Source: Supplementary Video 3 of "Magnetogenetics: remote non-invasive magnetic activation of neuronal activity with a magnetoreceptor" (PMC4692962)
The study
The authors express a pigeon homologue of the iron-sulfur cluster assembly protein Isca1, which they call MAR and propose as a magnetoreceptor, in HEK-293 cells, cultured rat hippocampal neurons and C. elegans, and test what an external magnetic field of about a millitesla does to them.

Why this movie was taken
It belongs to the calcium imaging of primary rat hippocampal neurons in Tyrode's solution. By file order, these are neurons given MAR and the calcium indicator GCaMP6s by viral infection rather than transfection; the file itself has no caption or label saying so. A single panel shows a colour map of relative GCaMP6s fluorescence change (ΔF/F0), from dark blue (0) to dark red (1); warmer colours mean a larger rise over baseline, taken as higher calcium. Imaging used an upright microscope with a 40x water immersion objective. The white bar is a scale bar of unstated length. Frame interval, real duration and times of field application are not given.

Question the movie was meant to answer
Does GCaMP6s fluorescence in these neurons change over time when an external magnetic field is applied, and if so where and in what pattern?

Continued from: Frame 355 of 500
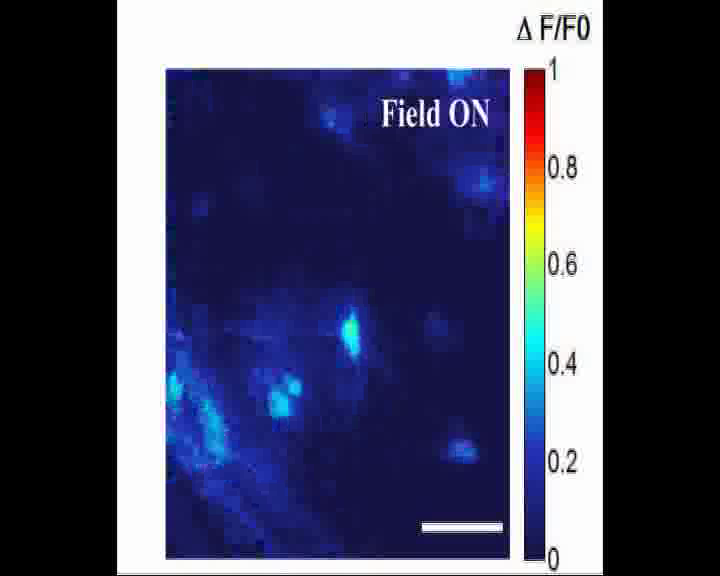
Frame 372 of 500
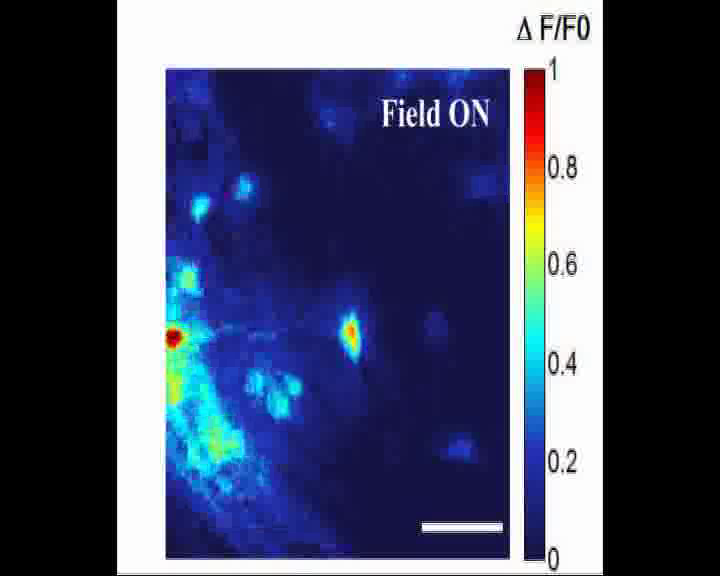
Neurons and processes on the band side are now taking in calcium in a strong, staggered wave of recruitment. A compact site at the border climbs steadily from near background to about 1, where the map's ceiling hides any further rise. The slender compartment reaches about 0.75, then levels off. Two small bodies farther up rise to about 0.4-0.5, one after the other, and another near the border joins soon after at about 0.55. The adjoining strips broaden to 0.4-0.6.

Fluorescence at the border site and small bodies rises by about 30-60%, far beyond the 10-13% swings, and the inward pair stays near 0.4 with a third lobe beside it, so a see-saw alone cannot explain them. The strips gain only about 15% while their surrounding haze returns, so part of their brightening may be the last swing reversing. My reading of this region as mainly fringes now looks too strong.

Glutamatergic recruitment and repeated firing would fit, as would calcium overload in stressed cells; focus drift may contribute. The scale-bar site and the patch below the label weaken, so any field response is regional and much delayed.

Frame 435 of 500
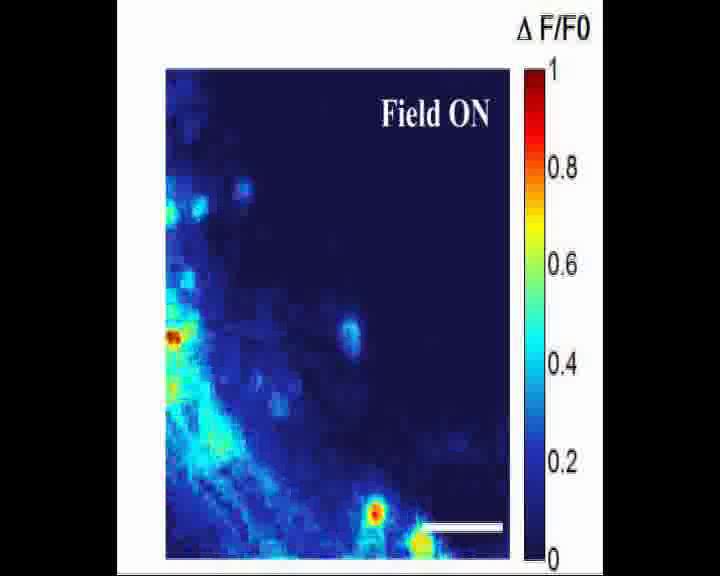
Calcium activity is shifting between neurons: early responders now lose calcium while new ones gain it, all under the same field. The slender compartment falls from about 0.75 to 0.35, gradually at first and then partly in steps, a fractional loss larger than the see-saw. Pumps and exchangers are probably outpacing entry as its firing slows or its calcium channels inactivate. The inward cluster also sinks, to about 0.25, but that small loss could be focus drift.

Two rounded, soma-like bodies light up in turn at the lower border: the first rises fast to about 0.9 and holds, the second follows to about 0.7. Another small body at the band-side border rises to about 0.8, then falls back. Synaptic recruitment or separate thresholds fit this sequence; stress-related overload or focus drift remain possible.

The band-side peak midway, with the strips reaching 0.7-0.85, soon falls back by a similar fraction along that whole side and is probably another swing, although the border site stays at or near the ceiling. Because the field stays on throughout this stretch, the declines are not a reversal, and constant field alone does not explain the staggered timing.

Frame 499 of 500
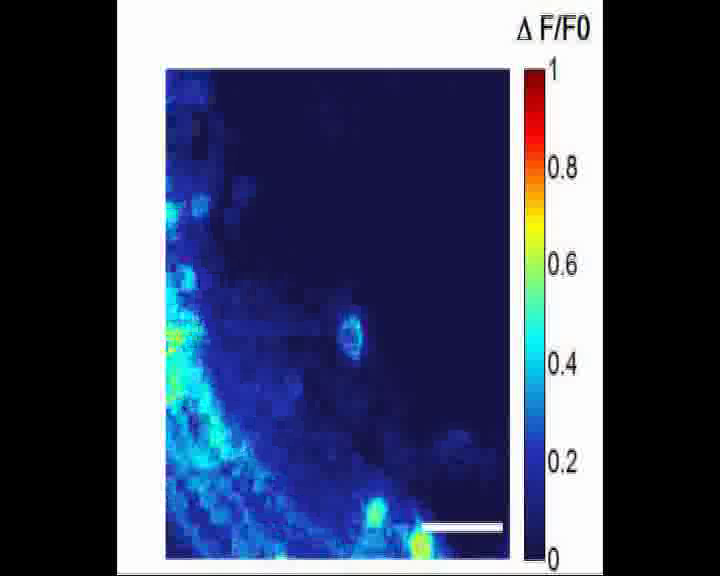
The active neurons are losing calcium as the movie ends, but mostly not in step with the field. "Field ON" disappears after frame 475, probably marking switch-off. The first lower soma-like body was already sinking from 0.9 to about 0.7 before then, and reaches 0.5-0.55. Its neighbour rises to about 0.8, begins to ease just before the label goes and ends near 0.6-0.65. The border site also starts down beforehand, ending near 0.6. Pumps and exchangers probably outpace entry as firing wanes. Calcium stays raised at many sites, so any reversal is incomplete.

Earlier, the band side surges together, with a thin neurite standing out, and is back in the next sample. A smooth gain of about 8-13% on that side, with a slight loss on the far side, explains it, and the lower bodies do not join, so it was probably another see-saw and not a network burst.

The slender compartment holds near 0.33-0.4, becomes broader and now shows a rim around a dimmer centre. It is probably a soma, but ΔF/F0 divides out resting indicator, so nuclear exclusion of GCaMP6s alone would not darken the centre; swelling or defocus, which brighten the edge, fit better. Without an MAR-free control, field causation remains unproven.

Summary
Cultured hippocampal neurons keep cytosolic calcium low with pumps and exchangers, and depolarization opens channels that raise it; GCaMP6s reports the balance slowly. Without a time scale, I use frame numbers. Through frame 184 the neurons stay near rest, with diffuse swings up to about 0.2 and, from about frame 165, a faint spot inward from the bands. "Field ON" is shown from frame 201 to 475, without a prompt, widespread rise. By frame 284 the inward pair of compartments reaches about 0.5-0.65 and a site beside the scale bar about 0.4. More sites join by frame 345, and by frame 372 the band-side border reaches the map's ceiling. By frame 435 early responders are losing calcium while two soma-like bodies at the lower border gain it. Some sites are already declining when the label disappears, and calcium is still raised along the border at the end. Synaptic recruitment, repeated firing or calcium overload could drive this. Several sudden steps (frames 67-69, 315-318, 348 and 445-448) raise one side and lower the other by roughly 10%, as a swing in illumination or focus would, and are probably not bursts.

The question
Partly. GCaMP6s fluorescence does rise after the field label appears: compare the quiet frames 1 and 114 with frames 284, 348 and 372. The rise is regional, delayed and staggered, beginning at a few isolated sites and later concentrating along the band-side border and lower edge. Frame 221 shows only one weak site soon after onset, and faint rises at the inward and scale-bar sites preceded the label. By frame 499 the label is gone, but some declines had begun earlier and reversal is incomplete. In the companion recording, by file order of a single transfected neuron (supplementary video 2), calcium rises within about 20 frames of each of two field labels and falls back after each; nothing here repeats like that. The movie therefore shows a rise during the field, not that the field or MAR caused it. One long application, without visible MAR-free or sham controls, cannot separate a field effect from spontaneous activity, stress or focus drift. A later study found no calcium response to such fields in hippocampal neurons expressing this protein, and saw spontaneous oscillations not locked to the field (PMC5352684).

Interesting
First, active sites change over: the inward pair and upper site fade as border and lower-edge bodies rise (frames 348-499). Activity may pass between neurons, or a tilting focal plane may reveal different cells. I am moderately sure of the sequence, not its cause. Blocking glutamate receptors, with a calcium-insensitive red marker to track focus and illumination, would test this.

Second, several sites hold raised calcium across many frames, suggesting prolonged firing or impaired clearance. Confidence is low without a time scale. Tetrodotoxin, electrical recording and a viability dye would help separate these.

Third, the slender compartment, filled at frame 372, ends as a broader rim around a dimmer centre. ΔF/F0 divides out resting indicator level, so nuclear exclusion of GCaMP6s alone is an insufficient explanation, and calcium crosses the nuclear envelope freely in hippocampal neurons (PMC1950097). Swelling or defocus, which would brighten the edge, could contribute; I am unsure which. Confocal imaging with separate nuclear and cytosolic indicators and a membrane marker would test it.

